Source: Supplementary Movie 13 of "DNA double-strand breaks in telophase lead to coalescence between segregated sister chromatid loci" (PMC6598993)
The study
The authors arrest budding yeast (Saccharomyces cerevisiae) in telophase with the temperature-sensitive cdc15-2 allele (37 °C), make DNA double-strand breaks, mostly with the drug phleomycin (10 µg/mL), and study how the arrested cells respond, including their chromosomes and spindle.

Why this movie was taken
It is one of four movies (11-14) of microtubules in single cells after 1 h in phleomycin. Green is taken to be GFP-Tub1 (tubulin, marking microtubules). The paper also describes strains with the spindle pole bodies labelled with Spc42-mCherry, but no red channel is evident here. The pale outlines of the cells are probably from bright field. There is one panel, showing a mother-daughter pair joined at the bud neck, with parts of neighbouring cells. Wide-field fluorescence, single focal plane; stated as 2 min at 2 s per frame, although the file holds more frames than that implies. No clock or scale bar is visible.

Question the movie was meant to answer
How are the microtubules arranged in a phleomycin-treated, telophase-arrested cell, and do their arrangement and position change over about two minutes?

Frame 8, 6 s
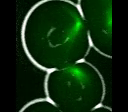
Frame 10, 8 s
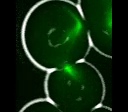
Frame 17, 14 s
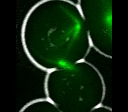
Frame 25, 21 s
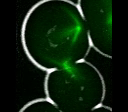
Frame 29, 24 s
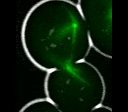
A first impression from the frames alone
The smaller cell's probable pole visits the larger cell and returns. Seen: the compact focus inside the smaller cell reaches the neck by about 8 s, lies just on the larger cell's side at about 13-20 s, and is back in its own cell by 22-24 s. The outlines do not move. Established: in a cdc15-2 block the poles are expected to stay far apart, one in each cell body. Inference: if the focus is a pole body, a segregated pole, and perhaps its attached chromosomes, can briefly re-enter the sister's compartment. That would bring sister loci closer and could help repair by recombination. Because the visit is short and reversible, sparse sampling would score it as either no regression or full regression. Limits: the pole is not labelled, and the brightest part of a tilted bundle could move without the pole moving.

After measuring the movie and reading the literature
Smaller cell's spindle pole briefly crosses the neck
In a DNA-damaged yeast cell arrested at the end of division, the microtubule hub of the smaller cell, probably its spindle pole, slips just across the neck for about 6-8 seconds and returns, an event the paper's own movie legend already describes.

Some tests cannot be run: the movie has no pole or DNA label and no z-stack, and no undamaged tubulin movie was supplied. Pole identity, chromosome travel and the link to damage stay untested here.

Yeast held in telophase should keep one spindle pole in each cell body. The first reader saw the smaller cell's microtubule focus step into the larger cell and return. That observation holds, for one event in one cell. Relative to a line across the neck, the focus moves from 11.7 px inside the smaller cell to 3.4 px on the other side. It is across in 4 of 59 distinct images, all consecutive (frames 15-22, about 6-8 s), and does not cross again. The outlines do not drift. Close-ups show a compact hub with radiating fibres. The visit is shallow: a 4 px shift of the neck line removes it, so a pole lodged in the neck remains possible.

A similar excursion occurs in one of three other tubulin movies, Movie 14, though there the crossing object is an elongated bundle. Movies 11 and 12 show poles near the neck without crossing. Two of four hand-picked cells is not a frequency.

The best explanation is a true, brief pole excursion. That a weakened spindle frees the pole and astral microtubules pull it home is the authors' model, not something the movie tests. Does the visit bring the poles closest? In Movie 13 it does not: 11-16 of 59 images show closer foci, with the minimum about 30 s later, each in its own cell. In Movie 14 it does: no image is closer than the crossing. No general statement follows.

None of this is new. The Movie 13 legend says one microtubule centre, an SPB, transiently crosses the neck and is quickly pulled back to the daughter; the supplied Movie 14 legend repeats it. The main text uses both movies to argue that astral microtubules stop poles passing through, explaining why both centromeres in one body is very rare with phleomycin alone. Figures show star-like microtubules, pole approach, poles ahead of centromeres, centromeres at the neck after phleomycin, and the nocodazole comparison. The Discussion already says brief coalescence is undercounted by end-point sampling. Poles repeatedly crossing the neck are also known in Cdc20-depleted cells with an undivided nucleus.

What remains is depth and dwell time for two events the authors describe. Spc42 and a DNA label in fast z-stacks, with and without phleomycin, would settle pole identity and whether damage matters. The finding is real, but it is the authors' own.

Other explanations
1. The pole stays in the neck or on its own side and the brightest part of a tilted bundle shifts: about 17%. For: the excursion is at most 3.4 px, the neck line is hand-placed, a 4 px shift removes it, imaging is one plane, and in Movie 14 the crossing object is an elongated bundle rather than a point. Against: in Movie 13 the focus and centroid move together with fibres radiating from the focus. 2. Stage drift or outline misregistration: about 2%; pinch points move about 1 px at most. 3. Clipping or bleaching: about 1%; peaks are below 255 and brightness falls gradually. 4. Separate question, not counted above: such visits may be ordinary in any cdc15-2 block. Untested for poles. Against, indirectly: about 88-93% of telophase-block and mock cells have elongated spindles in Fig. 5a (read by eye), and a centromere at the neck is rare without phleomycin in Fig. 2b.

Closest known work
PMC6598993 (source, opened): same movie, same event, same reading as a transient SPB crossing; it gives no depth, dwell time or neck-referenced trace in the parts read. Nearest other paper, PMC5365125 (opened at keyword passages): in Cdc20-depleted, metaphase-like arrest, SPBs, spindle and chromatin repeatedly translocate across the neck, with Spc42 labelled; differs in being pre-anaphase, with one undivided nucleus and no induced breaks. PMC12604858 (opened for keywords only, no match for spindle pole, microtubule or bud neck): same telophase-break system, on cohesin. PMC11253511 (abstract opening only): Msc1 in late-mitosis repair; no crossing mentioned there. PMC4887205, PMC3983083 (abstracts only): spindle position and exit, astral microtubule pivoting. Left as new: only the measurements of two already described events.

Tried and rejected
Drift: rejected (pinch points stable). Clipping: rejected. Duplicate frames creating a false dwell: handled by keeping distinct images. Neck-line placement: six lines tried; result lost at a 4 px shift. Tracker check: the same method recovers the Movie 14 crossing the authors report; in Movie 11's lower cell it jumped to the wrong focus and those values were discarded. My first-draft point that crossing is not the moment of closest approach: narrowed, because Movie 14 contradicts it (0 of 62 images closer than the crossing). Link to damage: not testable from the movies.

